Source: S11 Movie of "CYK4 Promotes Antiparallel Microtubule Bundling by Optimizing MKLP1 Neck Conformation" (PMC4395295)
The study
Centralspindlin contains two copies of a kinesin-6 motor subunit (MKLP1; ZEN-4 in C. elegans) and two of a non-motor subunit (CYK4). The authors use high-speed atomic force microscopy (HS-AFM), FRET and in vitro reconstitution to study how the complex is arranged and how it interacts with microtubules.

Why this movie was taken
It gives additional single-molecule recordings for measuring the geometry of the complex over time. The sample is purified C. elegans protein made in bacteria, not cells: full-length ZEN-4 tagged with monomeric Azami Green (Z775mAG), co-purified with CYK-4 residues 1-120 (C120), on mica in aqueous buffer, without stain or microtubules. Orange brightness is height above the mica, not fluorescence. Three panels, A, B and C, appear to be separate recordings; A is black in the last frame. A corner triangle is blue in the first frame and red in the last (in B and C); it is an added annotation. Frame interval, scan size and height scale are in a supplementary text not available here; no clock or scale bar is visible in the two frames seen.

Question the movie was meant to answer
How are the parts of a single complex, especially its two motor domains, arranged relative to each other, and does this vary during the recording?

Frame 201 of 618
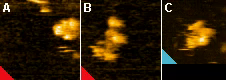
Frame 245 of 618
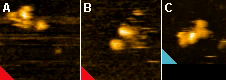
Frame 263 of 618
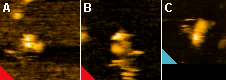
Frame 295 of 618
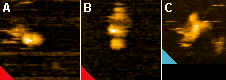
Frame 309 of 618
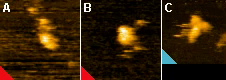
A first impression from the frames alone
The side lobe in C fades and returns long before the marked release. Seen: around 263-265 the body is an elongated two-lobed mass with little or no firm side lobe. By 282-300 the side lobe is back in its former direction, and the two end lobes do not part widely meanwhile. Inference: either the putative C120-neck projection can fold under, tilt or briefly detach and rebind, or it is not a unique marker of bound C120. So side-lobe absence alone does not prove dissociation. Two-lobed without the side lobe but still closed may be an intermediate between the intact and released forms.

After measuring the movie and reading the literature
A protein's side lobe briefly tucks in
In one force-microscope recording of one motor-protein complex, a lump on its side disappears into the body for under a second and comes out again; no large loss of material accompanies it, so folding is likelier than leaving and returning, but a small loss cannot be ruled out.

Two tests decide this, and neither can be run here: a label on C120, and raw height data. What follows is one dip in one molecule (panel C, decoded frames 223-435).

Centralspindlin's two kinesin heads flank a neck mass that binds CYK-4. In panel C this appears as two end lobes and one side lobe. The first reader saw the side lobe fade near 263-265 and return by 282.

The dip is real, but much shorter than stated. With single-frame fits the lobe lies 4-6 nm off the head-head axis in 249-257, 0-0.7 nm in 259-263, 3.5-3.9 nm in 265-267 and 6-8 nm from 269. At 100 ms per frame, full merging lasts under a second. My earlier median fit was clipped at 1.9 nm and made the change look more gradual. The heads do move: spacing rises from about 12 to 13.4-15.1 nm. Contrast, background and a fixed feature stay steady.

Did material leave? Firm volume during the dip is 0.94-1.08 of its neighbours, while losing the whole lobe should cost about 25%. Height moves from outside to inside. That speaks against loss of the whole lobe. It does not strictly exclude loss of C120, which is only part of it: C120 is roughly a tenth of the complex by gel size, and four-frame volume means wander by 9-11% with no release. The released molecule is no clean control either, as its volume falls by more than C120 can explain. Bulge size in the dip overlaps the released range (8 of 83 released frames reach 3.0 px). I put tucking at about 70%, brief loss and rebinding at 15%, and imaging at 13%.

In S5, 4 of 300 frames of a C120 complex have little or no painted neck mass, which returns in the next frame; S4 has none in 138, and S10 none in 72 before release. These are paint counts from one molecule each.

So 'side-lobe absence alone does not prove dissociation' is a fair caution. Folding versus rebinding is undecided in principle, though folding is favoured. 'Intermediate toward release' has no support: the dip was about 17 s earlier and reversed.

The nearest paper is the source itself. It reports varied head positions and plots head spacing around release, but no transient lobe loss in the passages searched; S4 Fig was not offered. Searches found nothing closer. This is most likely ordinary flexibility, of modest interest.

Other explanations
1. C120 leaves and rebinds in under a second: about 0.15. For: near-total lobe loss in 3 single frames, head widening toward 15 nm, and the limited power of the volume test. Against: no measured volume loss, immediate return at the same side, no separate particle seen in decoded frames, one co-eluting gel-filtration peak showing a stable complex in bulk.
2. Imaging (streaks, blur or the tail over the lobe): about 0.13. For: streaks in 259 and 265. Against: 261 and 263, with little streaking over the lobe, show it in single frames, and background and fixed feature are stable.
3. Visiting molecule supplies the lobe: about 0.02. No approach or volume gain seen.
4. On-path intermediate to release: no support. The dip is about 17 s before release and reverses; one molecule cannot settle it.

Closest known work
PMC4395295 (opened passages and figures, source; nearest): same sample, variable head and neck arrangement and a marked irreversible release. Left as new: one reversible merging of the lobe before release, with a modest head widening.
PMC7876049 (opened passages): CYK4 restricts MKLP1 heads, bead motion on microtubules; no lobe dynamics in the passages.
PMC7496922 (opened passages): HS-AFM tip strips streptavidin from biotin; binding sites lose and regain protein. Shows that true loss and return can occur under the tip, in another system.
PMC7592071 (listing only): molecules move during a scan.

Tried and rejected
Free three-blob fit swapped lobes with the tail. A heavier version gave no output. The first constrained fit had a lower bound of 1.9 nm that clipped the dip; refitted. Withdrawn from my first draft: 'shoulder never at the released level' (overlap), 'smooth over several frames' (medians), and the released state as a clean control for C120 mass. Painted cyan area is coarse. S10 frames 19-36 show a long body with the lobe still painted, not counted.

